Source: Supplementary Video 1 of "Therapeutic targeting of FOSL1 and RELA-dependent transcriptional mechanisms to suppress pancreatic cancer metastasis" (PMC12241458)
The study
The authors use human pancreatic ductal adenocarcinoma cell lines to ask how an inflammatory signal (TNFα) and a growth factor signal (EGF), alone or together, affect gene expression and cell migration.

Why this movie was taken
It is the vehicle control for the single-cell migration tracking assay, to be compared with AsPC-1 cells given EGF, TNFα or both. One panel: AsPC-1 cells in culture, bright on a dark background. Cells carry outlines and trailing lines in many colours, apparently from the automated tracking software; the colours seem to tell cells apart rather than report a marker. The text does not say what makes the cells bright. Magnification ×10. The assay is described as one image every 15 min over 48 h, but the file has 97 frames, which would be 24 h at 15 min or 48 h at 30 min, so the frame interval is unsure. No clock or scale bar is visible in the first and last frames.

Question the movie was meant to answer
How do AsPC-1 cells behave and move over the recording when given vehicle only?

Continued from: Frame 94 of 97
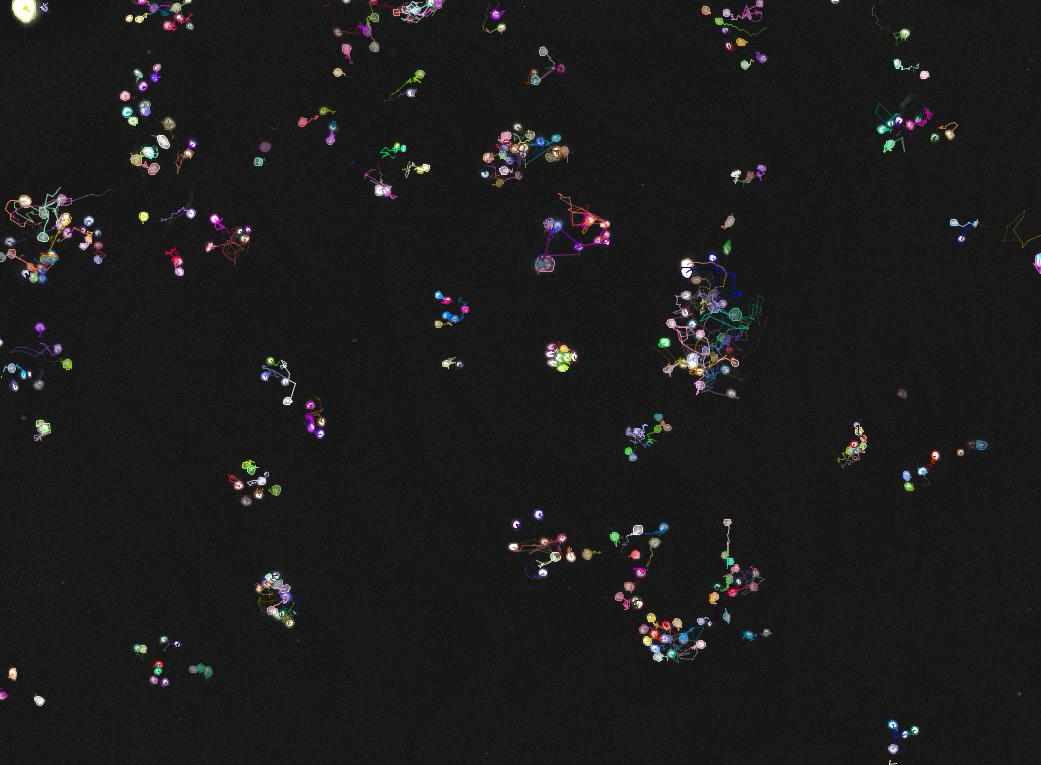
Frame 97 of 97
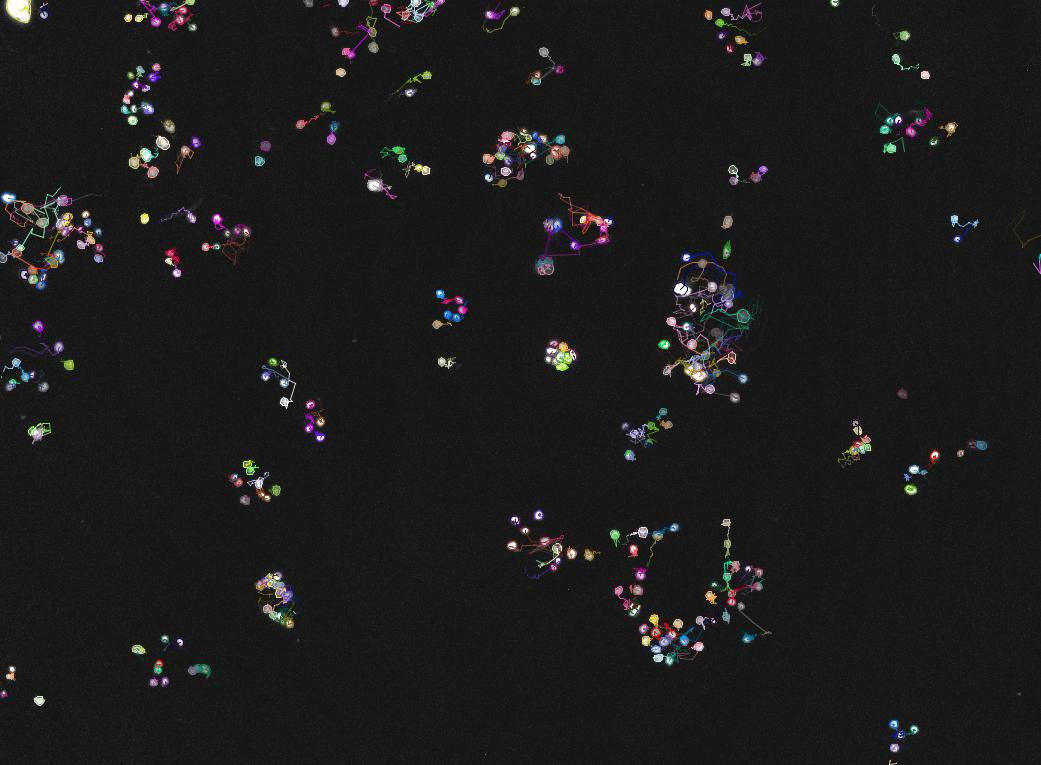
In these last few frames the AsPC-1 cells make mostly small moves within their clones, but division has not stopped: at least two more bodies in small groups become close doublets. The clearest movement is in the large, dim group, where the bright pair slides another two to three nuclear widths along the rim and a smaller cell trails it at about the same distance without reaching it. Following the rim may let cells keep adhesion to the group while protruding into free space.

In a small group of three, one body enlarges and brightens, perhaps a cell rounding for mitosis, but no split is seen. The small body beside the isolated cell below the ring shrinks to a faint remnant, so it was perhaps a fragment or a dying daughter, although no death marker is present. One small cell disappears from beside its neighbour and a body appears about four cell widths away; that jump is more likely a linking error than crawling. The faintest single never moved or divided.

Overall, vehicle-only cells divide asynchronously, form small clones and mostly wander locally, with occasional runs and reversible contacts. Added ligands must therefore be judged against appreciable baseline motility and proliferation; this movie cannot show its molecular drivers.

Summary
AsPC-1 cells given only vehicle crawled, divided and formed small clones. Crawling presumably depends on actin protrusion, and junctions could hold sisters together, but the probably nuclear signal shows neither. Frames 1–37 (to 9 h at 15 min per frame, or 18 h at 30 min) showed mostly local wandering, unsynchronised divisions and one persistent run of about six nuclear widths. That runner turned back by frame 49 (12 or 24 h). The large, dim group also gained nearby cells: the foursome beside it in frame 1 had probably joined it by frame 37. From frame 60 (about 15 or 30 h), clones loosened, tightened and merged, while division continued to the last frames (24 or 48 h). About 75–80 bodies became roughly 265–285, and some founders gave four. The count doubled about every 52 frames, that is 13 h at 15 min or 26 h at 30 min. The longer interval is likelier, because AsPC-1 grew more slowly than three other pancreatic lines (PMC9331846).

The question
With vehicle only, most AsPC-1 cells wander within a few nuclear widths, a few make short persistent runs, contacts form and break, and proliferation continues. Over any 12 frames the typical net displacement is less than one nuclear width, and about 95% of track segments stay under three. The same simple measurement on the companion EGF movie gives somewhat larger displacements (about 1.2 widths, 88% under three), from one field each. Frame 37 shows local tracks and one of the two longest runs, frame 79 the other (about seven widths since frame 60); frames 60 and 87 show clones reorganising; frames 1 and 97 show population growth. True speeds remain uncertain because scale and interval are unknown and links fail in crowded groups. Separation of sisters also adds displacement that is not sustained migration. The movie cannot show whether serum or secreted factors drive this baseline.

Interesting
1. Clones differ in cohesion. One starting pair becomes a tight cluster of about nine or ten by frame 97, while other clones spread. This could reflect heritable differences in E-cadherin or epithelial–mesenchymal state. I am confident of the difference, not its cause. Live E-cadherin imaging, then staining traced clones, would test it.

2. Some cells may be binucleate or polyploid. Two bodies pressed side by side since frame 1 merged into one bright, round body at frame 33, showed three lobes at about frame 40 and were three bodies by frame 45; the clone later contained a large, dim, lobed body. In other cancer lines, induced binucleate cells usually enter mitosis and some divide multipolarly (PMC3208627). Two overlapping cells, one dividing, could look similar; confidence is moderate for this cell and low for the large, dim group, whose big nuclei may simply be flattened. H2B and tubulin imaging at higher magnification, with DNA-content measurement, would distinguish these.

3. Runs often end beside other cells, as in the run to a clone's edge by frame 79. Contact may suppress the leading edge or capture the cell by adhesion. Confidence is moderate for the arrest in these examples, low for the mechanism. Comparing stopping rates with randomised tracks, then using Rac reporters and E-cadherin blockade, would test it.

